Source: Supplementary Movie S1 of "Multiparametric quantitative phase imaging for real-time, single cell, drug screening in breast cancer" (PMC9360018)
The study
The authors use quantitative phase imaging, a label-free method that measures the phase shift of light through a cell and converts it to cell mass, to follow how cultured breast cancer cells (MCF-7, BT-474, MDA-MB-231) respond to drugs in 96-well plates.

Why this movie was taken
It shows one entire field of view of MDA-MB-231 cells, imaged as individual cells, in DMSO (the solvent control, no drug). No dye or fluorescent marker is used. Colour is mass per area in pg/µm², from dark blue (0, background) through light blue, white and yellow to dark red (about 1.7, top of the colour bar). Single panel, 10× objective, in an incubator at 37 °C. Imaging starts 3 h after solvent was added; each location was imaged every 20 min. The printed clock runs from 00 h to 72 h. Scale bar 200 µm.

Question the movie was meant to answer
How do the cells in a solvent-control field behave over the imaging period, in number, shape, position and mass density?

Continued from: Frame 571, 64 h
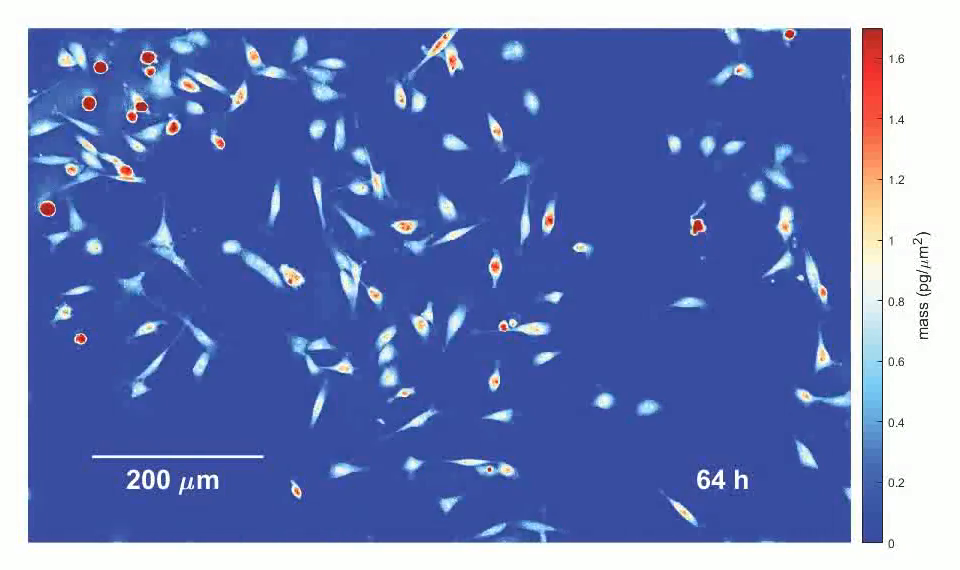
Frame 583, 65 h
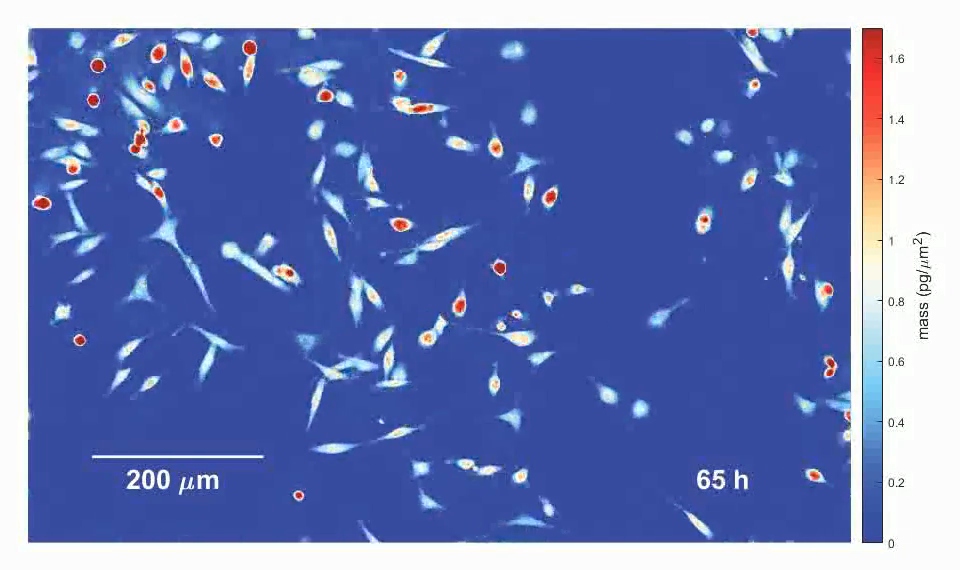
The control population keeps cycling 68 h after solvent addition, at about 130 cells, little changed since 62 h. The clearest division is at the right edge: a spindle withdraws its points into a dense sphere, then becomes two touching dense bodies within about 80 minutes, probably before the daughters' adhesions rebuild. A centre spindle has just rounded, probably entering mitosis. The left-edge sphere elongates, which could be early anaphase, while a top-edge sphere stays single.

The large right-hand cell shows two dense lobes but then draws into one compact oval, so close-lying daughters or failed cleavage both remain possible.

A spindle above the ragged cell shows how fast migration can be: it travels about 50 µm toward that cell and its tail shortens, as expected if myosin retracts the rear. The ragged cell stays undivided.

The lower-left round cell persists, and a small bottom-edge cell contracts into a similar dense sphere; weak attachment or early death is plausible.

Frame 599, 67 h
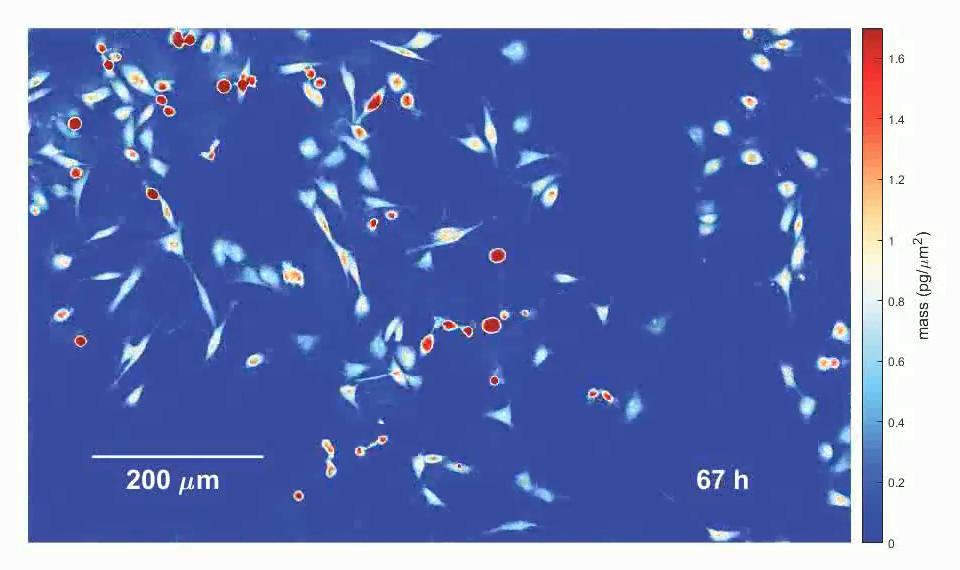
The control population is in another burst of division 70 h after solvent addition, and several flat cells finish the sequence within this interval. Two neighbouring spindles at bottom centre shorten into dense spheres, and both are pairs by 67 h. To the right, one of two pale discs rounds and splits even faster, within about 40 minutes. Such close timing among neighbours is probably shared ancestry, since sisters leave mitosis together. Two dense cells near the centre also round and give small pairs, while a third beside them has just become a large sphere.

The large right-hand cell now lies as two pale, separate bodies, which favours completed division over the failed cleavage I considered.

The central sphere stays round and undivided throughout, so it is either still in mitosis or delayed.

Death continues alongside: a small compact cell beside the upper-left patch shrinks and breaks into ragged fragments, consistent with apoptosis. The two small round cells at lower left and the bottom edge stay put, dense and single; the ragged cell is still undivided.

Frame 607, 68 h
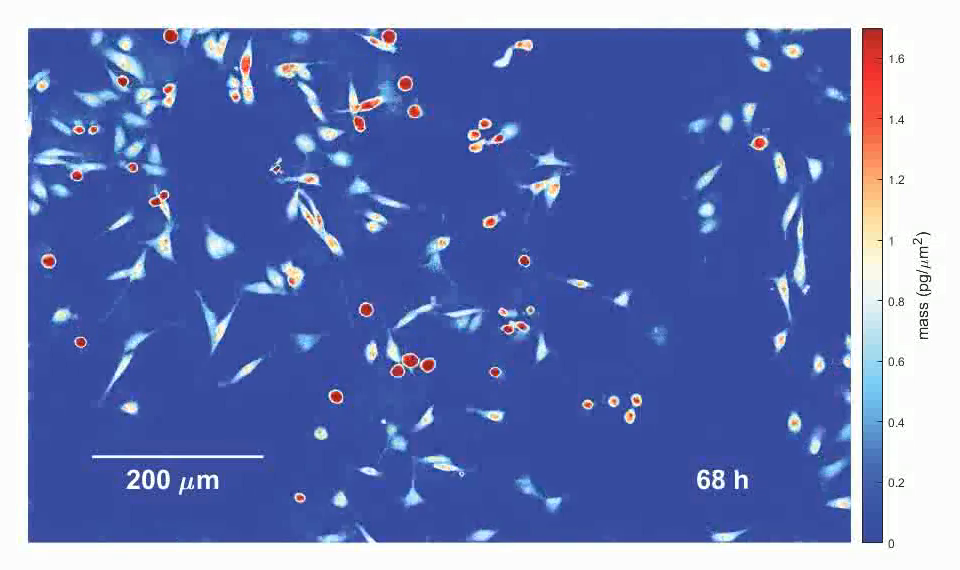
The control population is at a peak of mitosis 71 h after solvent addition, with about 150 cells. Two neighbouring flat cells at upper centre round together and become four small bodies by 68 h. At lower right, the remaining pale disc rounds and splits beside its partner's earlier daughters, again giving four, which supports shared ancestry as the reason neighbours divide together. The large sphere right of centre splits, and a sphere in the patch near the left edge turns ragged before yielding a pair, probably through cortical blebbing at cytokinesis. Below centre, a group of spheres has just formed, probably entering mitosis, while the earlier bottom-centre pairs have flattened.

The central sphere, which I thought still mitotic or delayed, pinches into two lobes at 67 h, shifts about 30 µm and looks like one smaller dense body at 68 h. Division with the daughters lying over one another is likeliest, because the density scale tops out and hides stacked mass; uneven division or death remain possible.

Fragments of the dead cell drift about 75 µm, as unattached debris would. The ragged cell and the small round cells at lower left and the bottom edge remain undivided.

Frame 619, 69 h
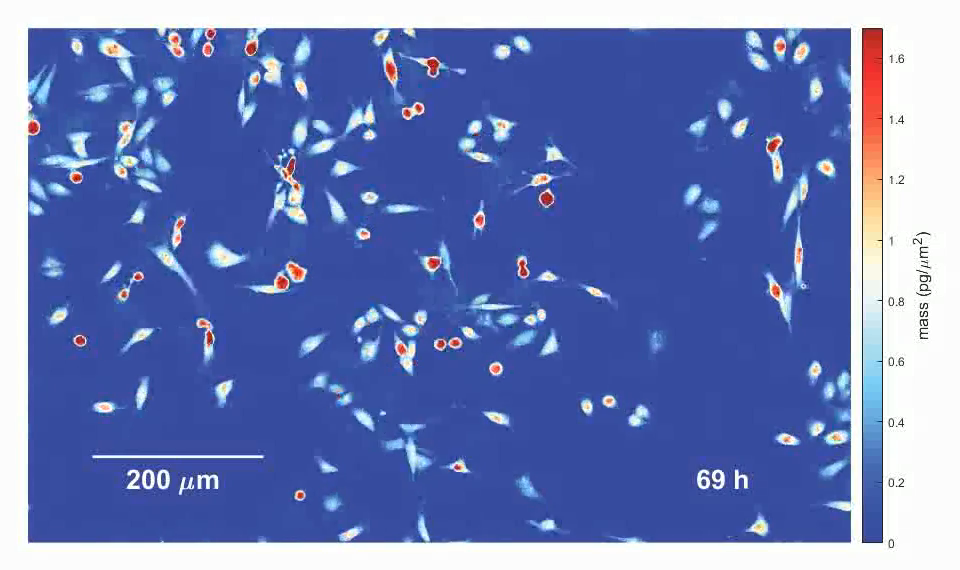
The control population is coming out of its mitotic peak 72 h after solvent addition, and total number stays well above 100. The group of spheres below centre was mitotic as suspected: all split within about 80 minutes, and most daughters are already pale, probably because cortical tension falls and new adhesions let halved mass spread. The four upper-centre bodies have also flattened. Only some of the lower-right four have, so respreading is uneven between kin.

Mitotic timing still varies. A flat left-hand cell rounds and splits within about 40 minutes, whereas an upper-centre sphere stays round for an hour before dividing. A spindle at right of centre has just rounded, so entry continues.

The dead cell's fragments now lie against a live spindle, which rounds and then elongates without clearly dividing; whether contact matters is unknown.

The ragged cell becomes denser, with a second dense body beside it. Because its pale neighbour is no longer distinct, that neighbour rounding is likelier than division. The small round cells remain unchanged.

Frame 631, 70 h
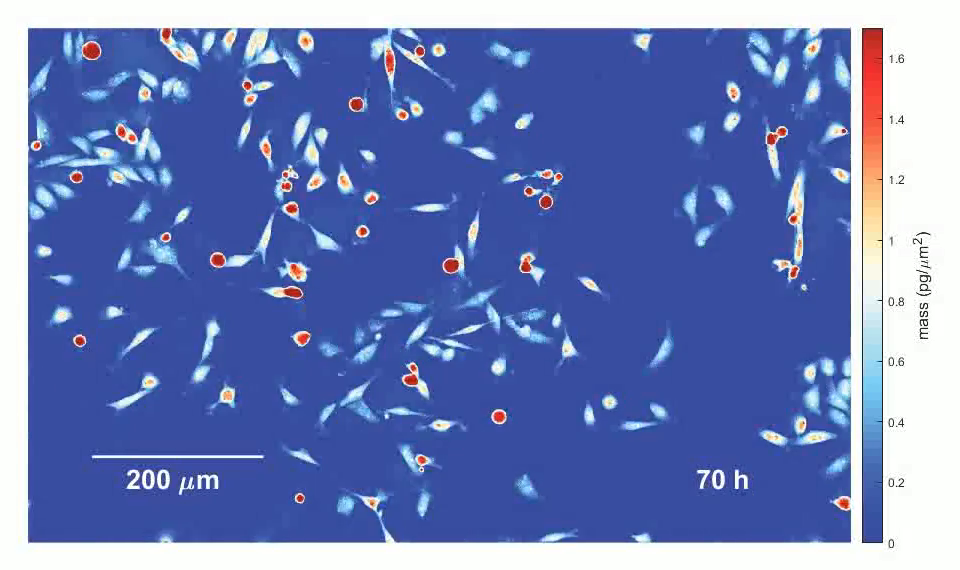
The control population has not left its mitotic peak, as I suggested: 73 h after solvent addition it stays well above 100 cells, with new cells entering mitosis as others finish. At right of centre, two neighbouring cells round and give about four small bodies within roughly an hour, while the sphere beneath them remains unsplit. Two cells near the right edge also become pairs.

The broad flat cell upper left of the ragged cell shows how abrupt entry can be: it thickens, then withdraws into a dense sphere within about 20 minutes, probably as adhesions release and cortical myosin tension rises. Fresh large spheres at upper left and upper centre probably mark more entry. The pair below centre has already respread.

The ragged cell is scalloped and single again, supporting neighbour rounding over division. That neighbour is briefly two-lobed, then one dense oval, so its outcome is open. Beside the dead cell's fragments, a live cell rounds into small dense bodies; division or death could explain this. The small round cells persist.

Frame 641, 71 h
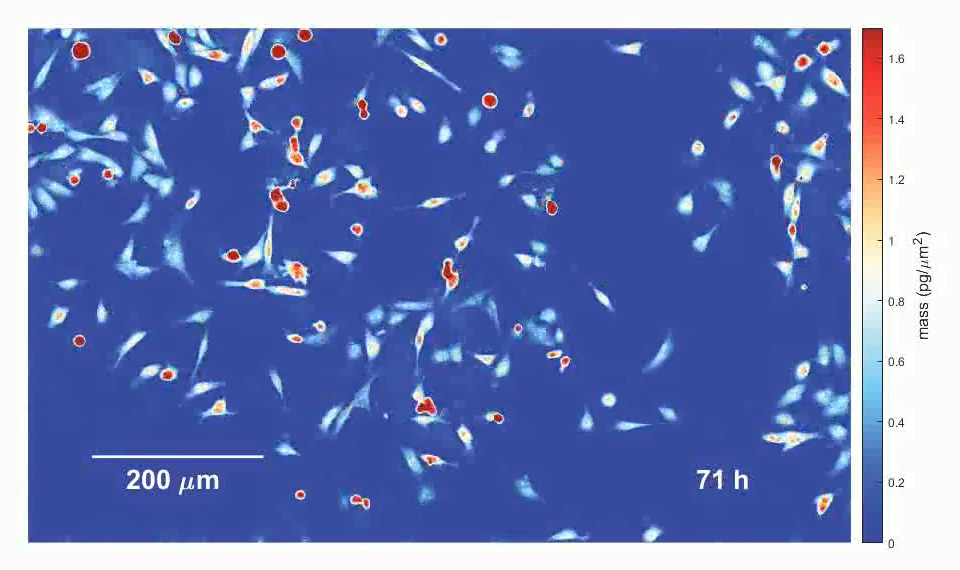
The control population is still in its mitotic burst 74 h after solvent addition, with well over 100 cells and no sign of the cycle slowing. A branched cell at bottom centre and a flat cell right of centre each withdraw into a dense sphere and become a pair within about 80 minutes. Older spheres also cleave: one below centre is pinched into a dumbbell, consistent with a contracting actomyosin ring, and the one below the ragged cell gives two small, separating bodies. New spheres at upper centre and the top edge probably mark further entry.

The small bodies right of centre mostly pale as they respread, while the dense cell beneath them has not clearly split. The large upper-left sphere also stays unsplit. It is about 20 µm across, against about 15 µm for a typical dense sphere here, and carries roughly twice the mass, so a polyploid or multinucleate cell slow to leave mitosis is plausible; phase cannot show its DNA.

The ragged cell's neighbour ends as two spindles in line, leaving division or two touching cells possible. A two-lobed dense body now lies beside the dead cell's fragments, perhaps two cells in contact. The ragged and small round cells persist.

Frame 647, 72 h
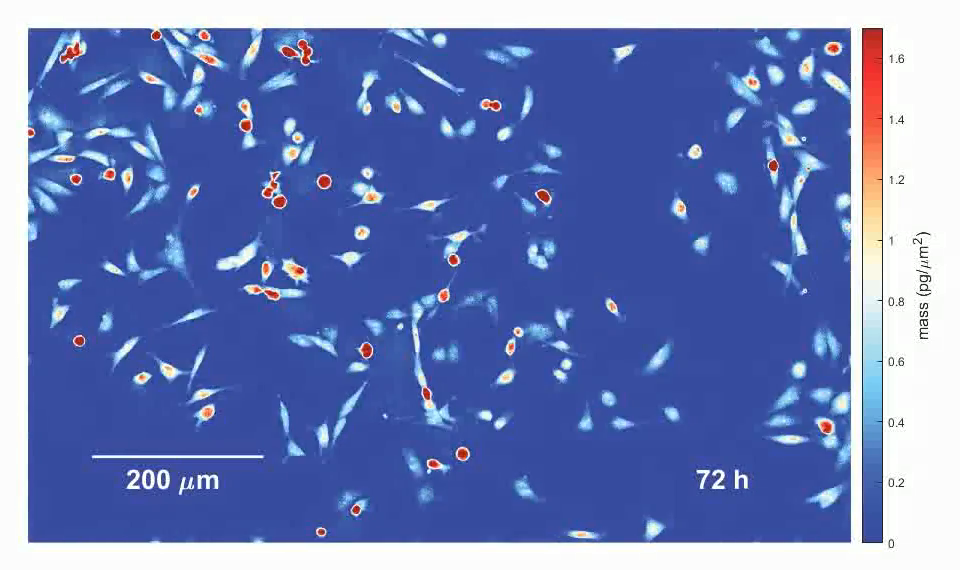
The control population ends the movie still cycling, 75 h after solvent addition, with about 180 cells compared with about 25 at the start, though edge traffic contributes to that difference. In roughly 40 minutes, a spindle beside the ragged cell rounds and becomes two dense bodies. A just-divided cell could not do this so soon, so the two in-line spindles I left open were probably separate cells in contact, not new sisters. The upper-centre spheres become pairs or lobed clusters, and a flat cell nearby rounds, probably entering mitosis.

The large upper-left sphere, round for about two hours, ends as an irregular cluster of several dense lobes. Multipolar division of an unusually large cell, blebbing at cytokinesis or death all fit.

The two-lobed body beside the dead cell's fragments separates into a sphere and ragged dense pieces, so death of one cell is plausible. The small bottom-edge cell shifts about 45 µm, consistent with weak attachment. The ragged and lower-left round cells never clearly divide.

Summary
MDA-MB-231 cells couple growth to a cycle of adhesion and shape. Spread, spindle-shaped cells crawl singly and gain mass. At mitosis they round into dense spheres, cleave, and respread as pale daughters, probably as cortical tension falls and adhesions rebuild. The field held about 25 cells at 00 h, 48 at 28 h, 80 at 46 h, 104 at 54 h, 130 at 61–65 h and about 180 at 72 h. The number doubled about every 25 h with no lasting slowdown. The first clear division came at 02–03 h; its two daughters divided again about 22 h later. Rounding to splitting often took an hour or less. Dense spheres became most numerous from about 63 h to the end, but as a share of all cells they were commoner at 09–14 h and 42–44 h, so the late burst largely reflects a larger population. Some cells contracted for hours and respread without dividing. Two clear deaths, at 12 h and about 66 h, were rare beside division.

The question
The movie answers this clearly for shape, position and number, and largely for mass. Number rises about seven-fold, mainly with visible divisions, but cells also cross the edges, so this is not an exact growth rate. Summed mass in the field rises in step, from about 5 to 39 ng, so mean mass stays near 220 pg per cell: growth and division are balanced. These masses come from the displayed scale, which tops out at 1.7 pg/µm², so dense spheres are underestimated. Cells alternate between spindles, flat discs and spheres; they migrate singly, yet crowding stays patchy, with gaps remaining at 72 h. Density peaks in rounded cells, falls as daughters spread, and also rises where cells overlap (62 h). One solvent field cannot show whether DMSO itself has an effect.

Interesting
The ragged cell stayed near its starting place and never clearly divided in 72 h, apart from a brief rounding and blebbing at 43–45 h. Its mass rose from about 300 to 400 pg by 12–16 h and then stayed near 400 pg to 45 h, almost twice the field average. It stopped growing without dividing, so a senescent or polyploid arrested cell is likelier than a slow but growing one. I am fairly sure of the behaviour, not the cause; a FUCCI reporter, DNA stain and senescence-associated β-galactosidase would test it.

Neighbours often divided together, as at 67–68 h, and the first sisters divided within an hour or so of each other, about 22 h after birth. Inherited cycle length could explain this, since cycle durations correlate among relatives in human cancer cell lineages (PMC7018508), but one other probable sister pair diverged. I am moderately confident of the clustering; lineage tracking could compare sisters with equally close unrelated cells.

A small, dense cell at lower left rounded from a spindle by 56 h and stayed in place to 72 h. It has roughly half the mass of dividing spheres and does not lose it, which argues against mitotic arrest and against a fragmenting death. Poor adhesion is my preferred guess, since partial loss of adhesion rounds interphase cells (PMC10165398). Histone-labelled chromatin with a viability dye would settle it.

